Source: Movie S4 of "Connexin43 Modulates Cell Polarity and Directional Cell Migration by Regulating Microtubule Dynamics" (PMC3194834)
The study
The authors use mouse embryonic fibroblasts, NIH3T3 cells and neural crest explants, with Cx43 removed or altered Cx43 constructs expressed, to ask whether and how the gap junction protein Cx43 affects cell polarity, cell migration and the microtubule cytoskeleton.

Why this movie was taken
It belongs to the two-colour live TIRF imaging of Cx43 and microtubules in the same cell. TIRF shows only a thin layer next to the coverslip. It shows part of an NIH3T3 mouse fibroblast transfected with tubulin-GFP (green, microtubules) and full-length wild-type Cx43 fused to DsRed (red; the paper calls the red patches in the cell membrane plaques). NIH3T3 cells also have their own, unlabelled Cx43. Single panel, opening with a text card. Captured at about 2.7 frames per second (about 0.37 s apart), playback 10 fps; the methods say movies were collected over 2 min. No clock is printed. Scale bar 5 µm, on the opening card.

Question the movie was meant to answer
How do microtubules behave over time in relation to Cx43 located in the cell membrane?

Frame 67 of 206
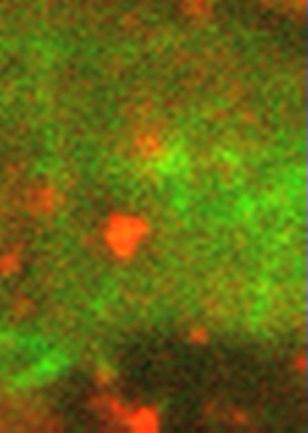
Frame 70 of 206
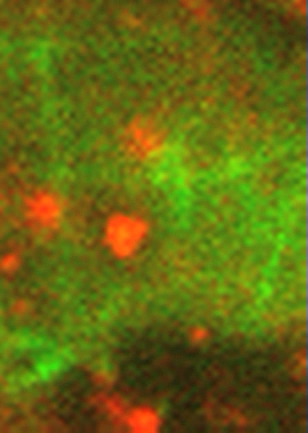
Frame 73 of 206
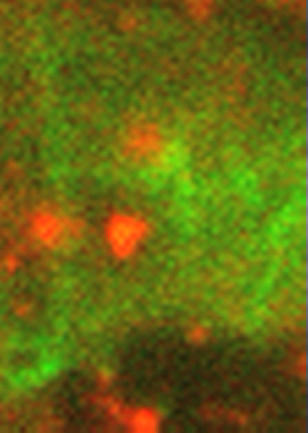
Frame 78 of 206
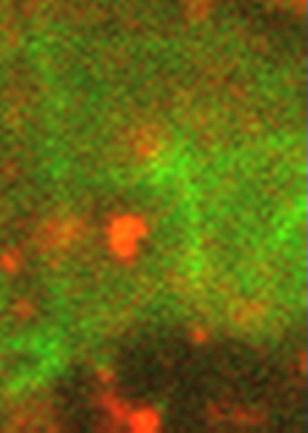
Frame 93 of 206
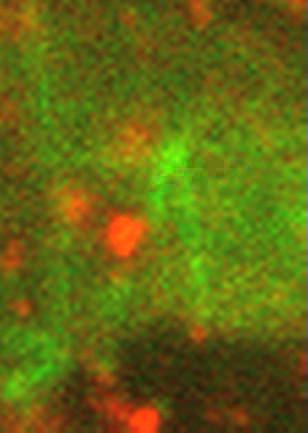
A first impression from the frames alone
The mobile Cx43 body seems to trace the same small loop twice, in the same sense. In the sampled frames the body starts on the side far from the plaque (67-71), shifts toward the sparse zone and then the plaque (73-88), turns back toward the level of the tubulin patch (93-94), and returns to its far-side station (102-106). It then repeats this order: toward the plaque (112-118), toward the patch level (120-123), and outward again (129-130). Each circuit is roughly 1 µm across and takes about 13 s. The body is brightest on the far side and often dim on the patch side. Simple back-and-forth motion on one track would not make a loop. Crossing microtubules, a tether or local cortical circulation could. The notes describe the steps but not this repetition. Two circuits, with gaps in identity around frames 78-93, could still be chance.

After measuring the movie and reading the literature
A connexin body loops twice near one filament
In one mouse fibroblast, one large connexin43 body circled twice in the same direction within about a micrometre over 27 seconds, clearly changing sides of a faint microtubule in the first circuit only, and a single track like this could still be chance.

Cx43 reaches the cell surface along microtubules, and this movie was made to show microtubules reaching Cx43 in the membrane. The first reader noticed a large mobile Cx43 body beside the anchored plaque that seemed to trace the same loop twice.

The observation holds, for one body in one cell. Inspected and tracked in every frame, it fades in near frame 58, stays visible through the interval where the reader feared a loss of identity, and vanishes between 133 and 134. It goes down on the left, right, up and back left, twice, counter-clockwise on screen, in 12.6 and 13.3 s, enclosing 0.62 and 0.32 µm². The second loop is thin: about some central points the track makes only one turn. The plaque is almost still and the upper red body does not share the motion.

Whether the repeated sense means anything is untested in the way it needs: no drug, no actin label, no depth. Shuffled steps and autoregressive walks rarely give two same-sense loops this large (0.7-2.6%), but shuffled blocks do in 10%, and surrogates keeping each axis's slow rhythm in 17%, with two turns in 32%. In Movie S3, 0 of 6 mobile Cx43 tracks made a second turn, though the same tracker found this one. That comparison is small and in another field.

The green channel adds something. Averaged frames show a faint vertical microtubule through the loop and a horizontal one above it. In circuit 1 the body is left of the vertical filament, then right, then left, in all six ways of fitting the line. In circuit 2 it starts left, but at frames 114-128 lies on or near the line, and its crossing to the right depends on the fit. So side changing is shown in 1 of 2 circuits. The fastest steps, up to 1.7-1.8 µm/s, tend to lie along the filament, but there are few of them and the test is weak (P=0.045, chosen afterwards).

The best reading, inferred at about even odds, is a large Cx43 vesicle making short motor runs along a microtubule in a corner bounded by a second one. Plain confined motion remains a strong rival. A steady orbit driven by motor torque is not supported: brightness at the crossings reverses between circuits.

The paper does not mention the body, although it appears unlabelled in Figure 8D. Helical cargo motion around microtubules is known in vitro, and confined cargo in cells is known; I found no report of a Cx43 body doing this. It is a real single event of a familiar kind. Calibrated 3D tracking of many bodies, with and without nocodazole, would decide.

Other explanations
1. Confined persistent random motion with no microtubule role. For: phase-randomised surrogates give two turns in 32% and same-sense halves in 17%; circuit 2 is thin and its side change is not robust. Against: shuffled-step and autoregressive nulls put the same-sense area at 0.7-2.6%; fastest steps lie along the filament. About 35%.
2. Motor torque carrying the body round the filament in one fixed 3D sense. For: circuit 1 crosses dim to the right (core 82) and bright to the left (133), as one orbit would. Against: circuit 2 brightness is reversed (149 then 78) and it may not have crossed fully; saturation makes depth crude. About 5%.
3. Local cortical or actin circulation, or a tether. For: repeated sense and confinement. Against: plaque and upper body 2-3 µm away do not circulate; no actin label, so untested. About 7%.
4. Several bodies alternating. Against: continuous track, no frame with two. About 2%.
5. Drift or codec artefact. Against: steady plaque, blocks away from body. Below 1%.

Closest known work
Nearest opened: PMC4137274 (passages). Dynein moves helically in either direction around bridged microtubules in vitro, proposed to help avoid roadblocks in cells. Same: cargo changing sides of a microtubule. Differs: purified motors, 3D, helices; here one body in a cell, 2D, one robust there-and-back side change. Left as new: a Cx43 body doing this in a living fibroblast, n = 1.
PMC9035719 (passages): 3D tracking of endocytic cargos, confined and active phases; cites axial moves past microtubule intersections. No Cx43; no repeated loop in the passages read.
PMC3908945 (passages): enlarged lysosomes of similar size move by motors and diffusion; no repeated loop in the passages read.
PMC6337258 (passages): annular Cx43 vesicles tracked by time-lapse; no looping in the passages read.
PMC9767927 (abstract only): kinesin-coated nanorods orbit microtubules in vitro.
PMC10662051 (abstract only): vesicles with opposed motors reverse without regulators.

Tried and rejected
'Four side changes of the filament' was dropped: six fit variants agree only for circuit 1. Fixed-sense 3D orbit: brightness at crossings reverses. Shared drift: plaque steady, upper body uncorrelated. Identity switch at 78-93: continuous. A low-threshold tracker was discarded because it linked noise in S4, including one false 3.1-turn track; the stricter one recovers the real body and no other double loop. One script failed on a coding error. A search for Bergman et al. on 3D microtubule intersections did not return the paper.

